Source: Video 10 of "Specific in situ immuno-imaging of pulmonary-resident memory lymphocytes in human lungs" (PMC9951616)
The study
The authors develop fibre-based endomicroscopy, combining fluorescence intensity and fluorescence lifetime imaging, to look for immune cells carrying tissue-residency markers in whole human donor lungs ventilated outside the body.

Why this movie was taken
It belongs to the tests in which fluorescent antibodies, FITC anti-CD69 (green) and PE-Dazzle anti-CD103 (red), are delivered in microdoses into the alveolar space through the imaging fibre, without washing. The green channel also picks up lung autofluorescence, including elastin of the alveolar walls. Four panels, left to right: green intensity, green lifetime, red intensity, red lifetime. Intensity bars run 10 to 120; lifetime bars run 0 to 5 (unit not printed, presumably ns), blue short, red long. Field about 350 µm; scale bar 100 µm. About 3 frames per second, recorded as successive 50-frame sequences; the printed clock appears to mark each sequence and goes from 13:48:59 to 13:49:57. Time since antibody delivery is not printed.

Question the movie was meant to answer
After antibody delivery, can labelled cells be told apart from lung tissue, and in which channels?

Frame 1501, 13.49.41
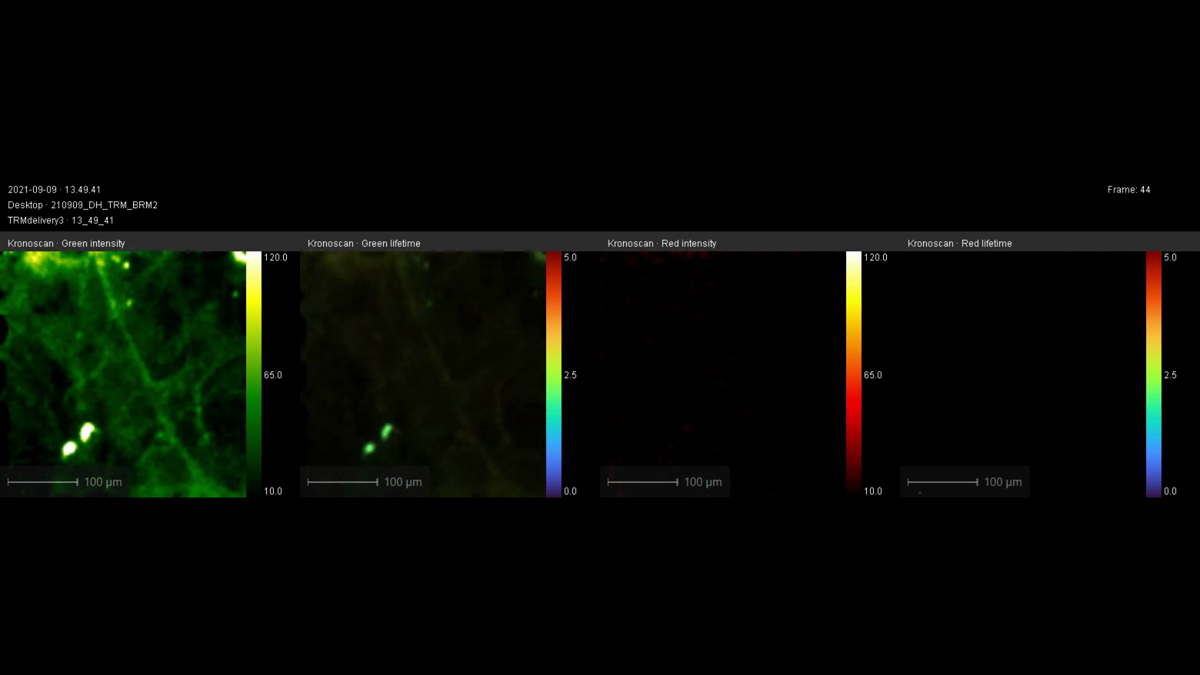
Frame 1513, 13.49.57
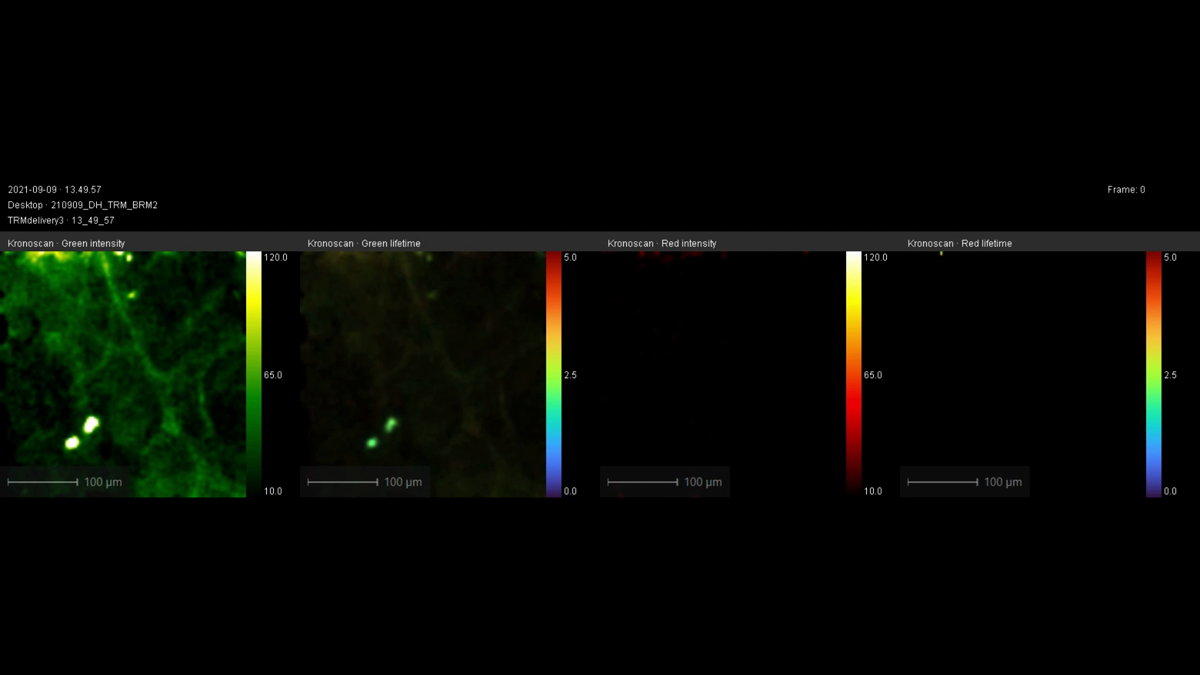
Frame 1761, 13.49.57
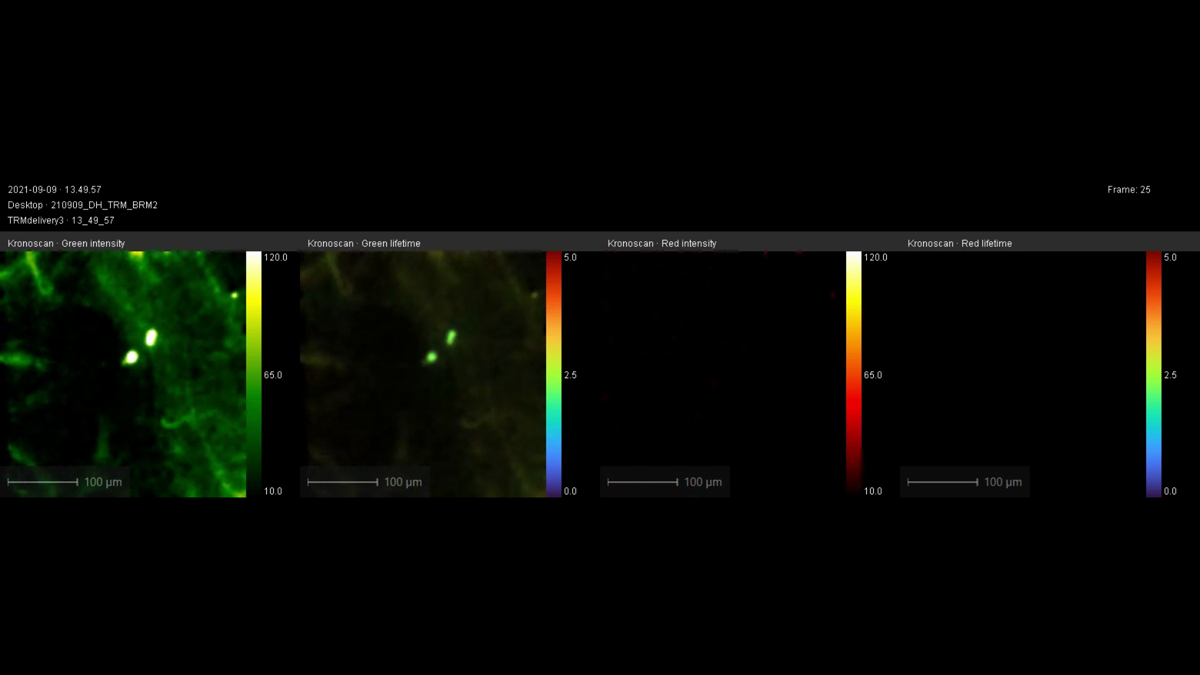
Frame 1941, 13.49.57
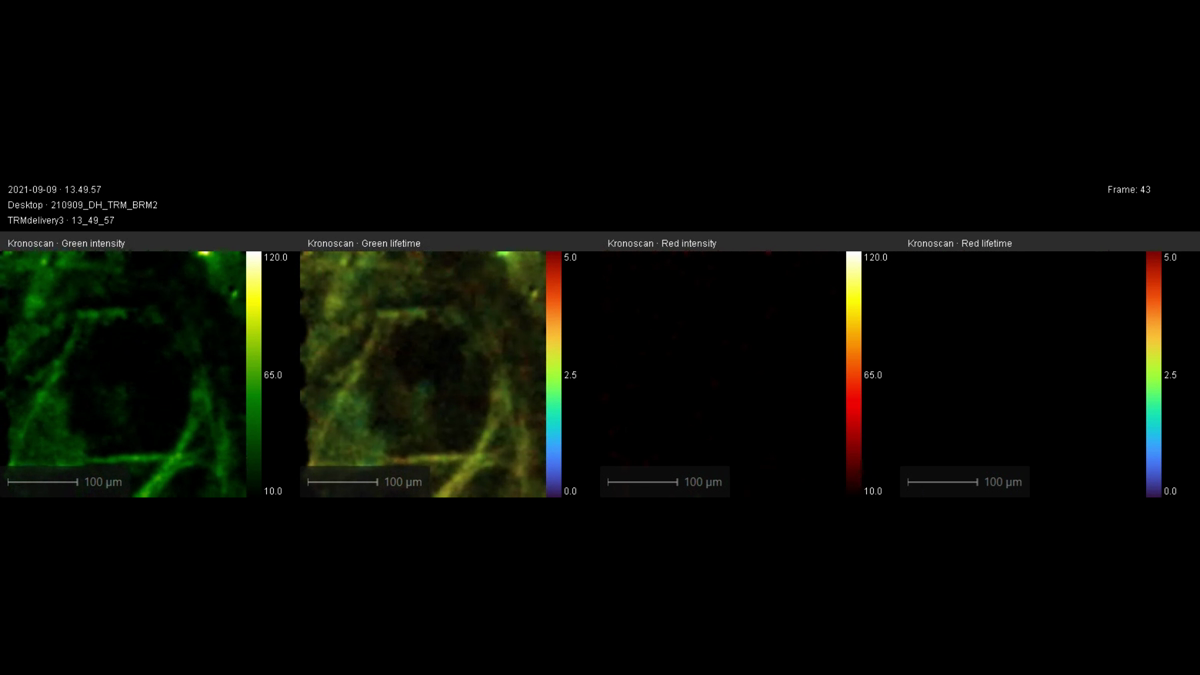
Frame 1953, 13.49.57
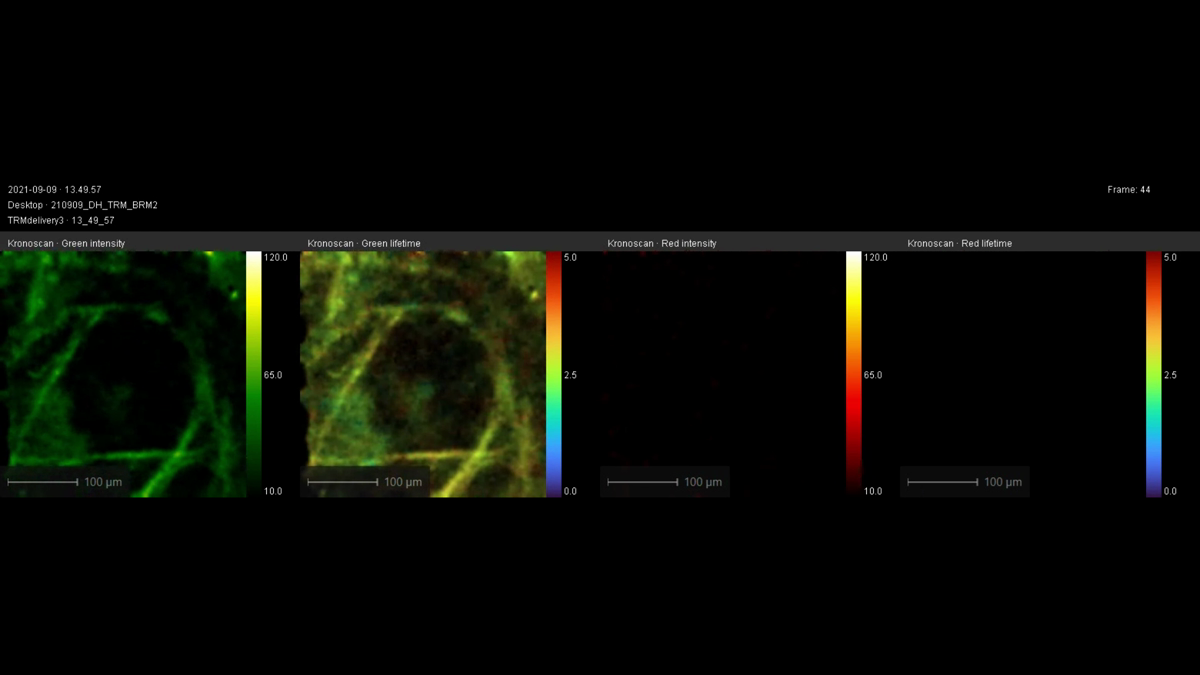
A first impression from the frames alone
The lifetime of the same two bodies appears to lengthen as they cross the field. Seen: the pair reads about 2.1-2.2 while creeping. As the same pair is carried across and out, its hue moves toward about 2.5. Antibody binding or pH should not change in the few seconds of a slide. A simple mixture with 2.8 wall signal would predict the opposite, because the bodies move beside a darker airspace and should read shorter, not longer. Inference: either lifetime depends on position in the fibre bundle or on saturation or photon pile-up, or the bodies contain several fluorophores sampled differently with focus. This matters because the 2.1-2.2 reading is the strongest lifetime evidence separating bodies from wall. The lower-left face-on patch in the last frames is also short, so a field-position effect deserves a test. A short-lived patch elsewhere in the field in frame 1 argues against position being the whole cause.

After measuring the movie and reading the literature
Lifetime readout depends on place in field
As one pair of bright bodies in a ventilated human lung slides across the fibre's view, their displayed fluorescence lifetime rises, falls and rises again, and the second body repeats the first body's values at the same places about a second later, so the change probably comes from the imaging system and not from the bodies.

Bright bodies in an antibody-treated alveolar field read a shorter green lifetime than the wall, the paper's lifetime evidence for labelled cells. The first reader saw this lengthen in one pair as it slid out of view.

The deciding tests, raw decays and a dye flat-field, are not possible here. Three substitutes did not reproduce the effect: pooled tissue, early bodies at the same places (11 pairs, r 0.19) and Video 12's cell. What follows holds for 2 of 2 bodies in one slide.

At rest they read 2.195 and 2.139, SD below 0.01. While moving, each rises to 2.45-2.50, falls to 2.27-2.31, rises to 2.54-2.57 and drops again to about 2.35. So the change is real in the display but is not a steady lengthening.

The two bodies travel nearly one line, one behind the other. At the same moment their lifetimes are unrelated (r 0.09, n=13); at the same place, about 1-4 acquired frames apart, they agree (r 0.98, 11 pairs, mean difference 0.03), and still do after background subtraction (0.97). The best match is at zero spatial offset. In f1753 one reads 2.36 and the other 2.50 while the rest of the field stays at 2.76. This speaks strongly against pH, binding or laser drift.

It does not settle the cause. The signal just beside each body covaries with it (rho 0.66 and 0.53), probably through its halo, since tissue 20-40 px away does not. Body B's lifetime also falls with its area (rho -0.53), A's does not, and both are clipped, so pile-up is not excluded. A tilted focus could also be locked to place.

The best reading is a place-dependent instrument bias for this pair, about 70%. Cores of unequal size and a single-exponential rapid fit make timing differences plausible; that is inference. A weak tissue pattern recurs between same-day movies (r up to 0.52), but two of the main movie's comparisons are within the null (0.12), and the bodies do not follow it.

The reader's position idea is therefore supported for one pair; saturation and mixed fluorophores remain weaker rivals. I found no mention in the source text, Figures 5 and 6, or the supplements opened. The nearest paper reports slight variation from modal dispersion within multimode cores.

During the slide both bodies stay below tissue 20-40 px away in 29 of 29 readings, by 0.09-0.46, so this pair remains distinguishable, sometimes narrowly. Differences of a few tenths between these bodies should not be read as biology without a flat-field.

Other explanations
1. Tilted focus or several fluorophores sampled by depth, about 10%. Both bodies would have to pass the same focus at the same field places; the depth was not measured.

2. Pile-up or saturation, about 10%. For: in earlier segments brighter spots read shorter (rho -0.41 to -0.71 with estimated peak), which mixing with the wall would also give. Against: during the slide no relation with contrast or estimated peak (rho 0.03, 0.06, n=30). Body area: A none (rho -0.03), but B -0.53, p 0.034, so it is not excluded. Both bodies are clipped in the display, so photon counts are unknown; pile-up varying with core transmission would itself be a place effect.

3. Mixing with wall signal or display colour bleeding, about 5%. For: the near ring covaries with the body (0.66, 0.53). Against: that ring includes the halo, the 20-40 px ring does not covary, and subtraction leaves the place agreement at 0.97.

4. Real change in the bodies (pH, binding, quenching), about 3%. Against: it reverses within a few frames and differs between the two at the same moment.

5. Global timing or laser drift, about 2%. Against: same-time r 0.09, steady surrounding field.

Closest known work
PMC6363193 (opened, keyword passages) is nearest. Same: fibre lifetime endomicroscopy; reports "slight variation in lifetime ... within the individual cores due to modal dispersion" in a 19-core multimode fibre. Differs: seen for the shortest lifetimes, within cores, and stated as not expected or observed in its imaging bundle. Left as new: only that one pair in this movie shows a place-locked swing of about 0.4 across the field of a mixed-core bundle; the link to modal dispersion is not shown.

PMC12251131 (opened, keyword passages): motion artefacts in pulmonary lifetime imaging; no place-dependent lifetime in the passages seen.

PMC10973459 (not opened, abstract): systematic timing delays in a SPAD camera, corrected in software; different hardware.

PMC9951616 (source, opened): does not report it.

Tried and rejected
- First tracker lost the pair at the f1733 jump; replaced.
- Tissue as a flat-field: recurs partly between movies, fails to predict the bodies when pooled.
- Early bodies at the same places: r 0.19, counts against a map that holds for all bodies. The all-pairs figure r 0.88 (251 pairs) was not used, because most pairs are the same slow body.
- Video 12's cell: no match, 35 minutes later and dim.
- Brightness: limited by clipping; B's area correlates, A's does not.
- My first statement that the peaks do not follow the neighbouring ring was wrong: the near ring covaries with both bodies; only the wider ring does not.
- Part-3 tissue map of a check is contaminated by the bodies' halos; not used.

